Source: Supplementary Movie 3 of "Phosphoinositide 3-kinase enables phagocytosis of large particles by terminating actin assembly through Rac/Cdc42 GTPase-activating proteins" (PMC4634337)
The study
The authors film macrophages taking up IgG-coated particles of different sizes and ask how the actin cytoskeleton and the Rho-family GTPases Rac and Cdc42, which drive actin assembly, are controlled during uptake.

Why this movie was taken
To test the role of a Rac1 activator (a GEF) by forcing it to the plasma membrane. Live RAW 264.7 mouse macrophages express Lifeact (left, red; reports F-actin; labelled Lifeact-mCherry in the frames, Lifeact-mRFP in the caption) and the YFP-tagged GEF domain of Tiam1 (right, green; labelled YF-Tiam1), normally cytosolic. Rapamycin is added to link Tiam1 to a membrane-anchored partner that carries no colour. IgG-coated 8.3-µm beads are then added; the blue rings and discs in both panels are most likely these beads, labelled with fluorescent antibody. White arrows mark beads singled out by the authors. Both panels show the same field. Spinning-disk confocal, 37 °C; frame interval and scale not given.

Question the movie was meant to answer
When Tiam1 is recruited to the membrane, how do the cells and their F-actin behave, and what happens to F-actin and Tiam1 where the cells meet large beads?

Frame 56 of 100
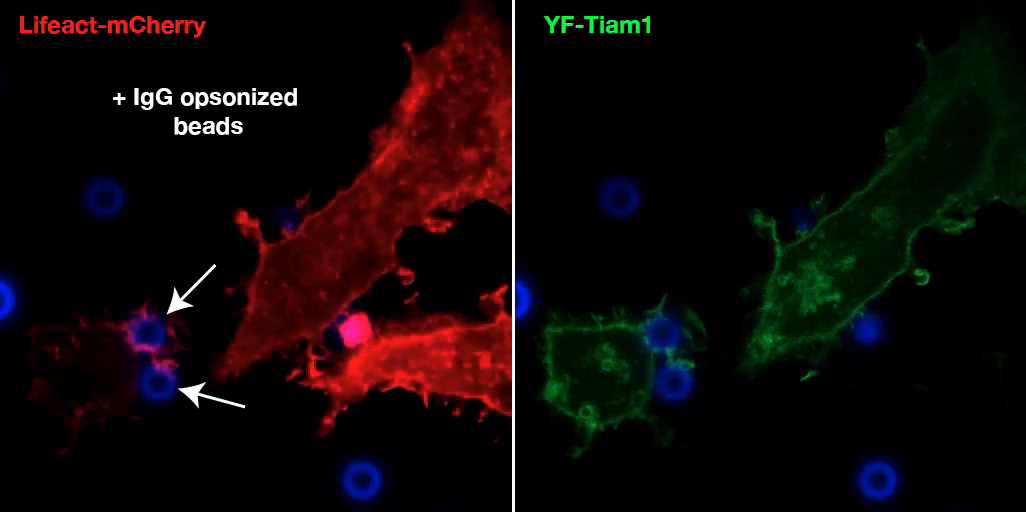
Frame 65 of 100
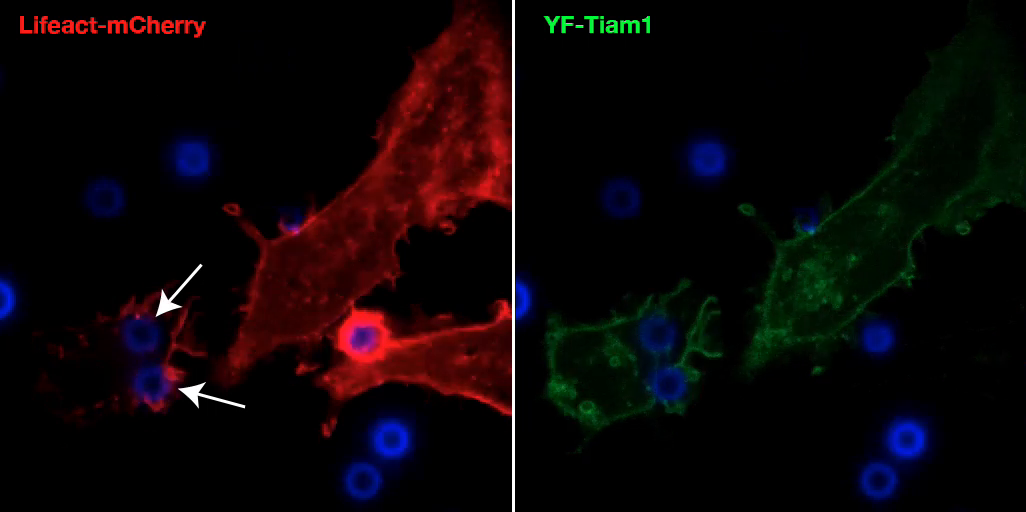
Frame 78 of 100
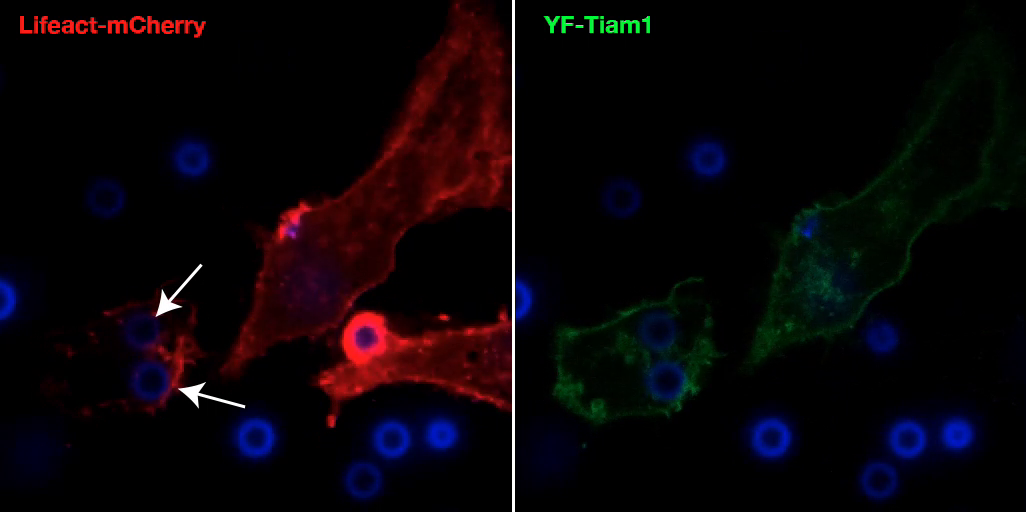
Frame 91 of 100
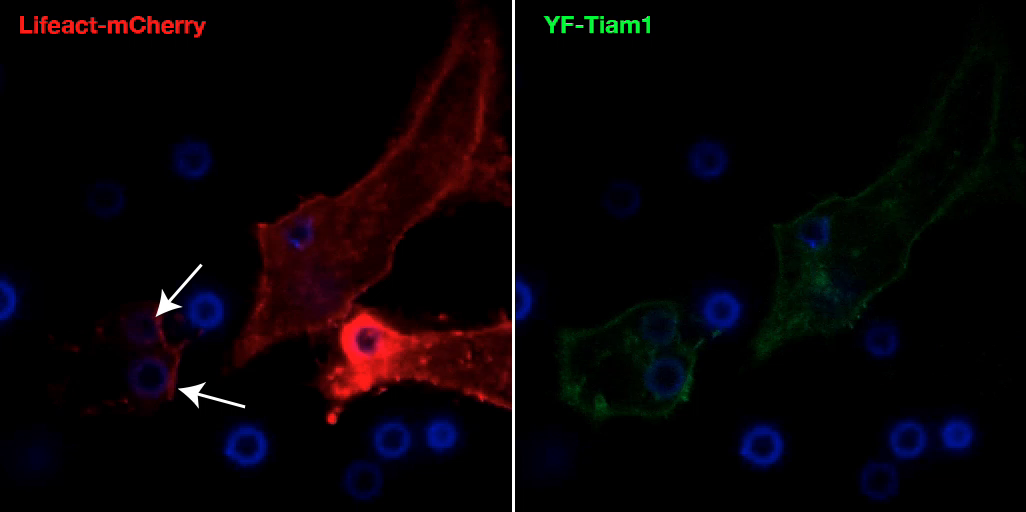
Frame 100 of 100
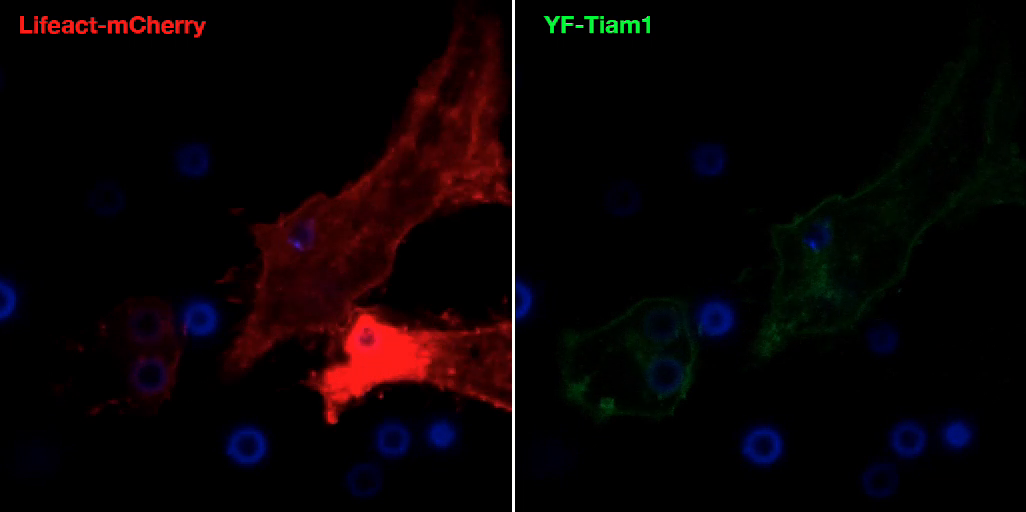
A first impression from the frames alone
Actin clears from cup membrane that still carries a Rac activator. Lifeact gathers at the upper marked bead by frame 56, then falls sharply at its cell-facing side by 65. The lower bead follows by 78. Tiam1 dips at the base but later outlines most of both beads, with only a weak Lifeact halo. Known biology: large-target uptake needs actin removal at the base, and Rac GAPs can end Rac activity. Inference: local inactivation or disassembly outweighs the tethered GEF at the cup. The partial Tiam1 dip means local GEF loss could also contribute.

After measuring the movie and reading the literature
Actin leaves bead cups despite tethered Rac activator
As macrophages swallow large beads, the actin scaffold disappears from the cell-facing side of the cup even though a forced-on activator of that scaffold is only partly lost; the authors made the movie to show essentially this.

The movie cannot test the cause: it has no Rac sensor, no GAP, no neutral membrane marker and one focal plane. What follows is about intensities in 3 beads taken up by 2 cells.

A macrophage swallowing a large antibody-coated bead first builds actin under it, then removes that actin so the bead can sink in. Rac drives the building. The movie asks whether pinning a Rac activator, Tiam1, to the membrane stops the removal.

It does not. After panel registration and bead tracking, Lifeact on the cell-facing side of the upper marked bead falls from 99 at frame 56 to 16-18 at 64-66. At the lower it falls from 87 at frame 60 to 13-15 at 72-78. The outer side of the lower bead becomes brighter in the same frames. A third bead, in the other Tiam1 cell, falls from near saturation to cytoplasmic level. Of the two other movies, the untreated cell clears actin and the PI3K-inhibited cell does not.

One measurement goes against this: distal Lifeact falls too, and dividing by it removes the effect. I trust the outer cup as the better reference because distal Lifeact drops almost to zero.

The claim about Tiam1 needs correcting. It falls about 3-fold at all three bases, 2.7-2.8-fold beyond distal fading at the two marked beads, and this holds across sectors and bleed-through corrections. At the third bead it falls before Lifeact. Later a Tiam1 rim is clear at the lower bead and weak at the upper. Lifeact also returns there as a diffuse halo, so the last frames do not show Tiam1 without actin at the marked beads. Flattening of ruffles bright in both markers could lower both.

The best reading is still local Rac shut-off that outweighs the remaining activator. Its support is mainly the paper's: FKBP-Tiam1 leaves uptake efficiency unchanged, while locked-active Rac1 and Cdc42 lower it.

The finding is not new. The movie's own caption says forced Tiam1 recruitment is not sufficient to preclude actin clearance and that actin disassembles while Tiam1 remains. The text and Fig. 1i repeat it, and the GAP inference is theirs. They also allow that GEF removal could occur in normal uptake. In Dictyostelium, a native GEF protein is weaker in the cup interior and leaves after engulfment.

What remains is a caveat: Tiam1 association is partial, not constant, while actin clears. An inert tethered fluorescent protein imaged in 3D beside Tiam1 would separate specific loss from geometry.

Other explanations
1. Local loss or dilution of tethered GEF. Main cause about 20%; partial contributor about 45%. For: about 3-fold Tiam1 loss in 3 of 3 beads, 2.7-2.8-fold beyond distal fading in the two marked beads; in bead 3 Tiam1 leads Lifeact. Against: residual Tiam1, and late Tiam1 rims at the lower bead and around bead 3. The paper does not rule out GEF removal in normal uptake.
2. Geometry: ruffles or folded membrane flattening lowers both signals; about 40% as a contributor to the Tiam1 dip. For: early patches are ruffles bright in both markers. Against: Lifeact falls more than Tiam1 in every setting. No membrane marker to decide.
3. Bleaching, focus or crosstalk explains everything: under 5%. For: distal Lifeact also falls strongly. Against: outer-cup actin rises in the same frames; the dip survives with and without crosstalk correction.
4. Late rims are nearby endomembrane or cytoplasm: about 20% lower, 50% upper, 40% bead 3. For: one plane, Tiam1-bright organelles nearby. Against: ring shape at the lower bead and in Fig. 1i.

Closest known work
PMC4634337 (source; opened, passages): same movie, same beads, same conclusion. Left over: the partial Tiam1 dip and the late Lifeact halo, not described in the passages read. PMC7416115 (opened, passages): in Dictyostelium the GEF-containing RGBARG is strong at the cup rim, weaker in the interior, and leaves rapidly after engulfment; similar in showing less GEF in the cup interior, but it is a native multidomain protein in an amoeba, not a tethered GEF. PMC4502309 (abstract opening only): Rab35 leaves new phagosomes in RAW264 cells; different GTPase. Four searches found no other tethered-GEF phagocytosis experiment.

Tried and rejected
Splice artefact: only frames 21-36. Crosstalk: dip present with no correction and with three corrections. Distal-membrane normalisation of Lifeact: it removes the Lifeact effect (0.8-1.5-fold) but the reference falls to near zero, so I did not rely on it. Tiam1-poor neighbour as a no-GEF control: actin around its bead stays bright to frame 100, contrary to the expected clearing, but 62-100% of the ring is saturated and it is one cell, so no claim.

